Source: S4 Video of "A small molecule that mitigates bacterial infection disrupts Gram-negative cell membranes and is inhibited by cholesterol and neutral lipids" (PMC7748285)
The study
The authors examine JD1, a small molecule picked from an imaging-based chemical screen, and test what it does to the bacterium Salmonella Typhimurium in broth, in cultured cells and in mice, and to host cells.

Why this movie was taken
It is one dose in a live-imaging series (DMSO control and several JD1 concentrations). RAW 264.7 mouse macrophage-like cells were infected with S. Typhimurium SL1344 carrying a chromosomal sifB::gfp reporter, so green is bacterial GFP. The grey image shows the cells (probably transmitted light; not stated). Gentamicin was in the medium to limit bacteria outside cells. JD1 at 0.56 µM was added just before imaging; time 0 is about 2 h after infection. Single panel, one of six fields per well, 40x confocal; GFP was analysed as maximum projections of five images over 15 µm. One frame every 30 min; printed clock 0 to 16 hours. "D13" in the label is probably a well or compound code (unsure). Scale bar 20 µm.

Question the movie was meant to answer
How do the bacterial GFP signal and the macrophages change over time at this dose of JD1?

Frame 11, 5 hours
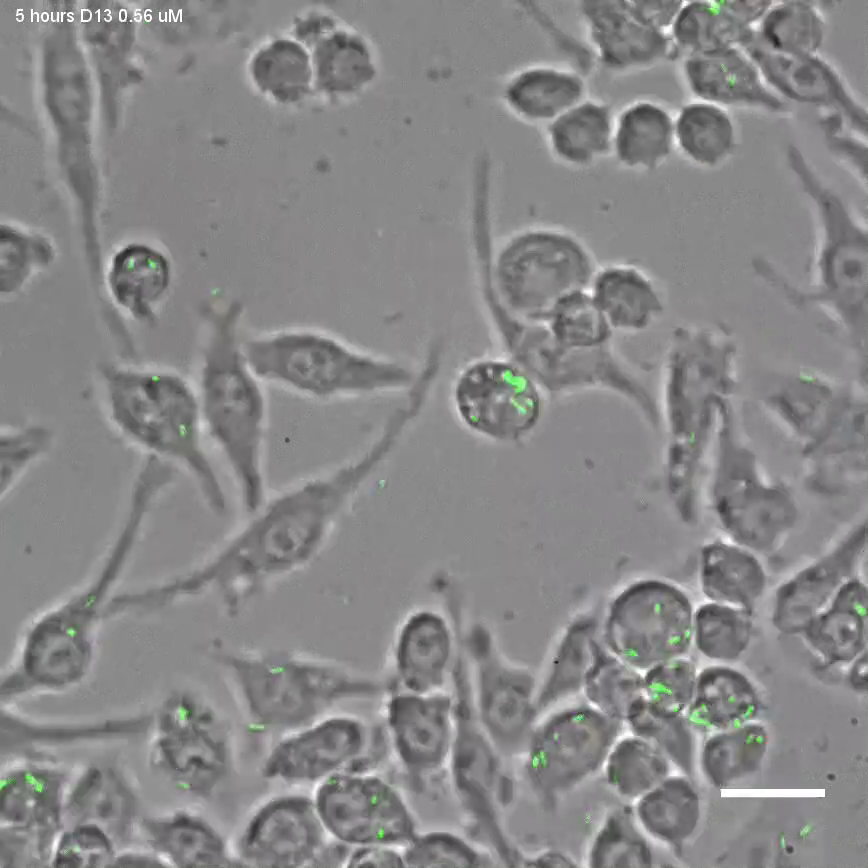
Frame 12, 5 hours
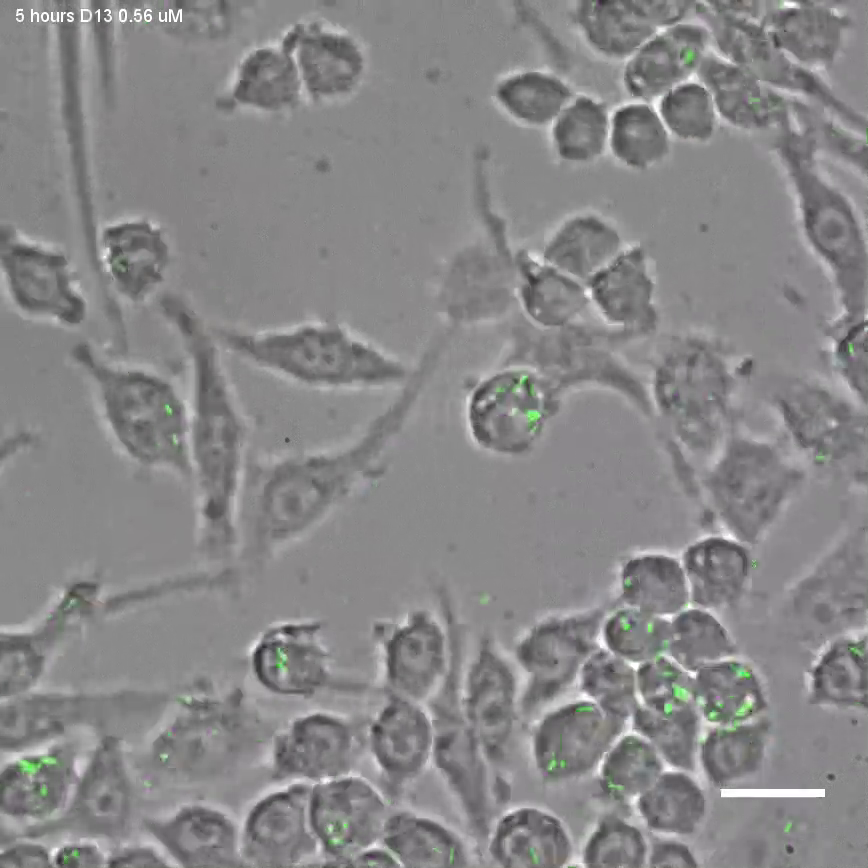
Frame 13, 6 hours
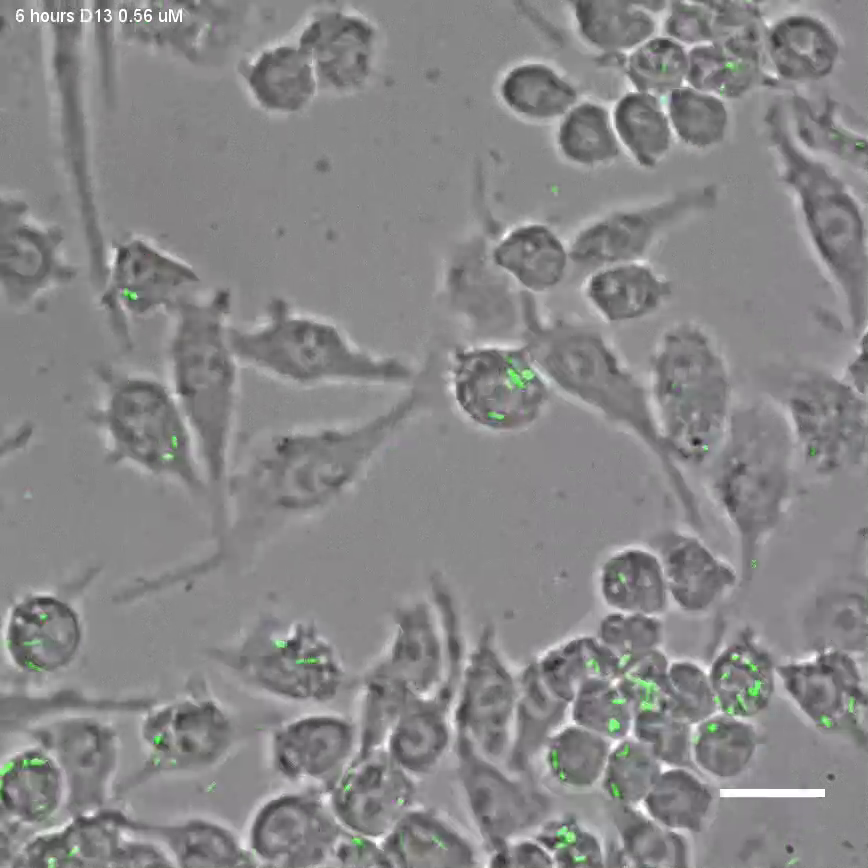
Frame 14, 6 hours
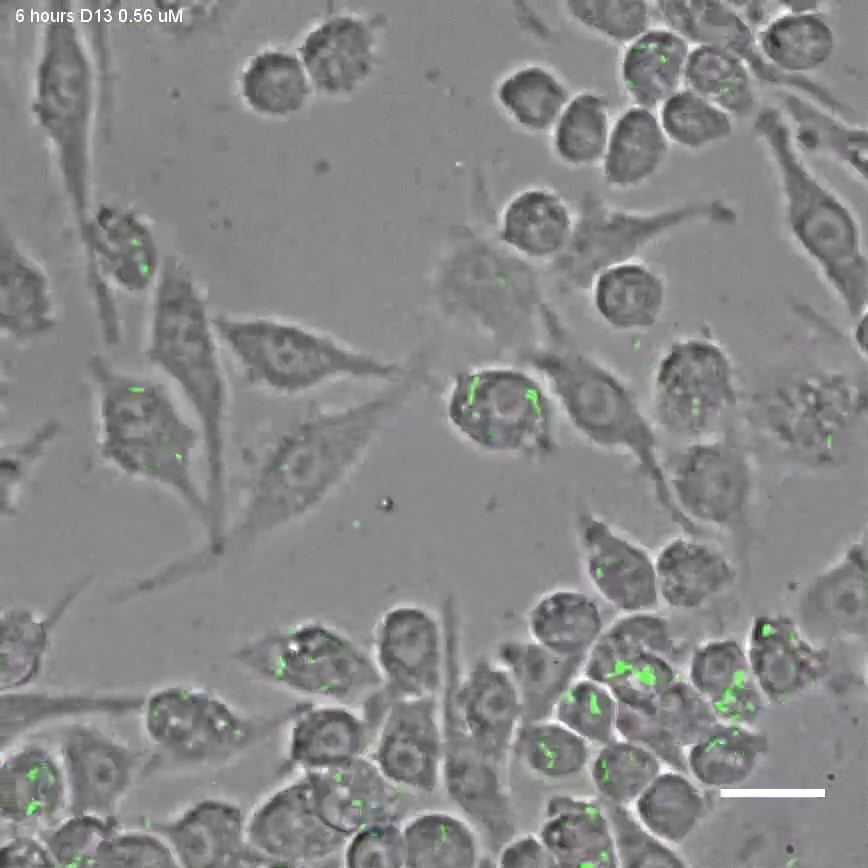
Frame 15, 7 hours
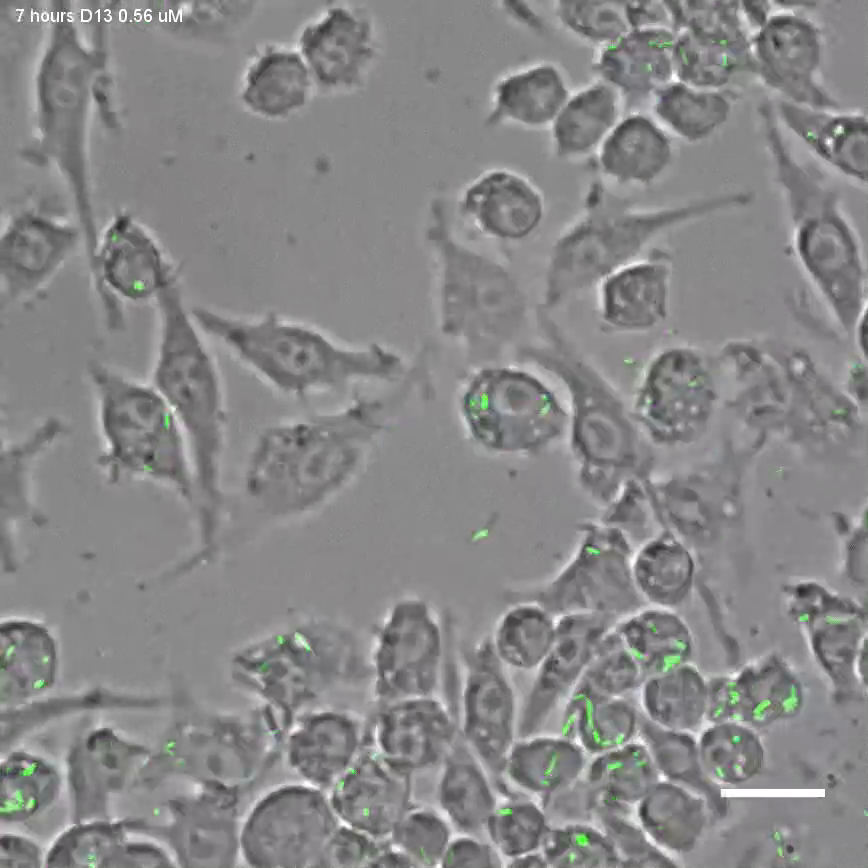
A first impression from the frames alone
One host loses about half its bacterial signal hours before it divides. Seen: this macrophage's GFP area more than triples by 4-6 h, then falls to about half by 8 h while it is still a single cell; it divides at about 9 h. Dilution to daughters cannot explain the earlier fall. Inference: killing, reporter shut-off or movement out of the imaged depth within one traceable host. It declines before the field does, suggesting that the turning point is set cell by cell and may come earlier in an isolated host than in crowded ones.

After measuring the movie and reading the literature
One macrophage's bacterial glow fades before it divides
In one drug-treated macrophage the visible bacterial fluorescence fell by about 40-50% in the hours before the cell divided, but this was 1 of 4 dividing hosts followed, and the trace cannot show whether bacteria were killed, dimmed or left the imaged layer.

JD1 was added to Salmonella-infected macrophages and the bacteria were followed by GFP driven from sifB, a gene switched on inside host cells. The first reader noticed one isolated, well-infected macrophage losing about half its green signal before dividing. The tests that would give the cause (a constitutive marker, a viability dye, the z-stacks) cannot be run here, and the repetition test came out against a general claim: the fall appears in 1 of 4 dividing hosts at growth-blocking doses.

In that one host the loss is in the pixels. GFP area rises from 120-175 px to about 540 px at frames 10-13, with one dip to 364, then averages about 300 px at frames 15-18 while still one cell. Mitosis follows at frame 19. Summed green falls in parallel. The rest of the field rose 1.6-fold meanwhile. Sharing between daughters cannot explain this.

It is not a strong measurement. The encoding dims green in every second frame from about frame 12 (S4 even frames 0.83 of neighbours). Odd frames alone still fall, 536 and 552 to 256 and 288, on two points each side. The host holds only a few rods, its trace jumps by a third or more between frames, and a permutation test on windows chosen afterwards gives p = 0.057. Elsewhere, an S4 host blinks to zero and returns next frame, and a DMSO host sinks to near zero for three frames before growing strongly.

The other hosts disagree. In S4, the lower-left host keeps its faint signal up to its own division and the upper-left rises to frame 21. At 1.7 µM a host keeps its GFP (616, 596 px) until it divides and only then fades; at 5 µM another gains signal up to division. Being isolated does not predict an early turn.

The likeliest account is scatter among hosts, with imaging noise, around an average already plotted: Fig 1G shows the well mean at 0.56-5 µM rising to roughly 8 h, then slowly declining, although the text says accumulation was completely blocked. End-point CFU falls with dose, so some bacterial loss is plausible. Killing, reporter shut-off, exit from the host and escape from the imaged planes remain unseparated; a referee raised the reporter problem. Faint green did not increase as bright green fell, and the signal did not recover, which weighs modestly against focus alone.

The nearest paper is the source itself. I found no single-host traces in the passages of it or its sister papers that I read. Variation among macrophages and cargo fate at division are known in other settings. What is left as new is one host's trace.

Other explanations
1) Geometry, focus and sampling (about 0.35 as main cause): five planes over 15 µm; the host rounds to about 17 µm across (about 88 px; 20 µm is about 104 px, my reading of the scale bar). For: an S4 host drops to 0 thresholded px at frame 12 and returns to 104 at frame 13; a DMSO host reads 48, 0, 0, 8, 116 px over frames 11-15, then grows (identity followed by eye). Against: the host was already round and bright at frame 11, though smaller than at frame 18; faint green does not rise; no recovery. Not testable without the stacks.
2) Spreading of overlapping clumps in the projection: expected to raise area, so does not explain the fall.
3) Video compression (about 0.05): real and alternating; the odd frames still fall, on two points each side.
4) SPI-2 reporter shut-off with live bacteria: untested; no constitutive marker. A referee raised the same concern.
5) Bacteria leaving the host: specks lie outside at frames 15-16; at frame 19 a rod sits in a protrusion, not visible at frame 20. Not traceable at 30 min.
6) Dilution to daughters: excluded for frames 13-18, since division comes later.
7) Isolated hosts turn earlier than crowded ones: counted against. Of 4 isolated hosts at growth-blocking doses besides this one, none turned early before division: S4 upper left rises 32->168 to frame 21 and S4 lower left stays 76-116 over frames 12-19, S5 left and S6. Sub-regions of S4 peak at frames 15-19, except the right-middle one at frame 33. The two S4 hosts are faint, so a fall in them would be harder to detect.

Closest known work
Nearest: PMC7748285 (opened, passages and Fig 1; the source): same cells, drug and reporter, population-average rise and decline. Left as new: one host's trace, with its timing before its own division. 
PMC9223311 (opened, passages): sister compound D66, same sifB::gfp assay, 16 h end point and CFU; no single-host kinetics seen. 
PMC6007937 (opened, passages): original SAFIRE screen; end-point GFP and CFU; no tracking seen. 
PMC3427505 (opened, passages): single-cell Salmonella-macrophage dynamics without drug, early infection; shows hosts differ. 
PMC2535564 (opened, passages): cargo followed through division of macrophage-like cells and sometimes extruded by daughters, but yeast and no drug. 
Not opened, abstracts only: PMC10478088 (heterogeneous Listeria outcomes in macrophages), PMC12677785 (bimodal SPI-2 expression, relevant to the reporter rival).

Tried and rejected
Compression as the cause: gives an odd/even flicker but not the fall. Rounding before mitosis hiding GFP: weakened, since the host was round and bright at frame 11. Faint out-of-focus green replacing bright green: no rise. An isolation effect: not found in two more isolated S4 hosts or five sub-regions. Repetition before division in S5 and S6: 0 of 2. Positive check: the same measure recovers growth in DMSO, 0.18 µM and 1.7 µM hosts. Limits: all circles were hand placed; some S6 even-frame circles were interpolated, and its last circles follow one daughter; the S5 circle meets the frame edge at frames 9-10. Expulsion at division was considered (rods in small protrusions beside new daughters, S4 frame 19 and S5 frame 13), but two events at 30 min spacing are too few to claim.

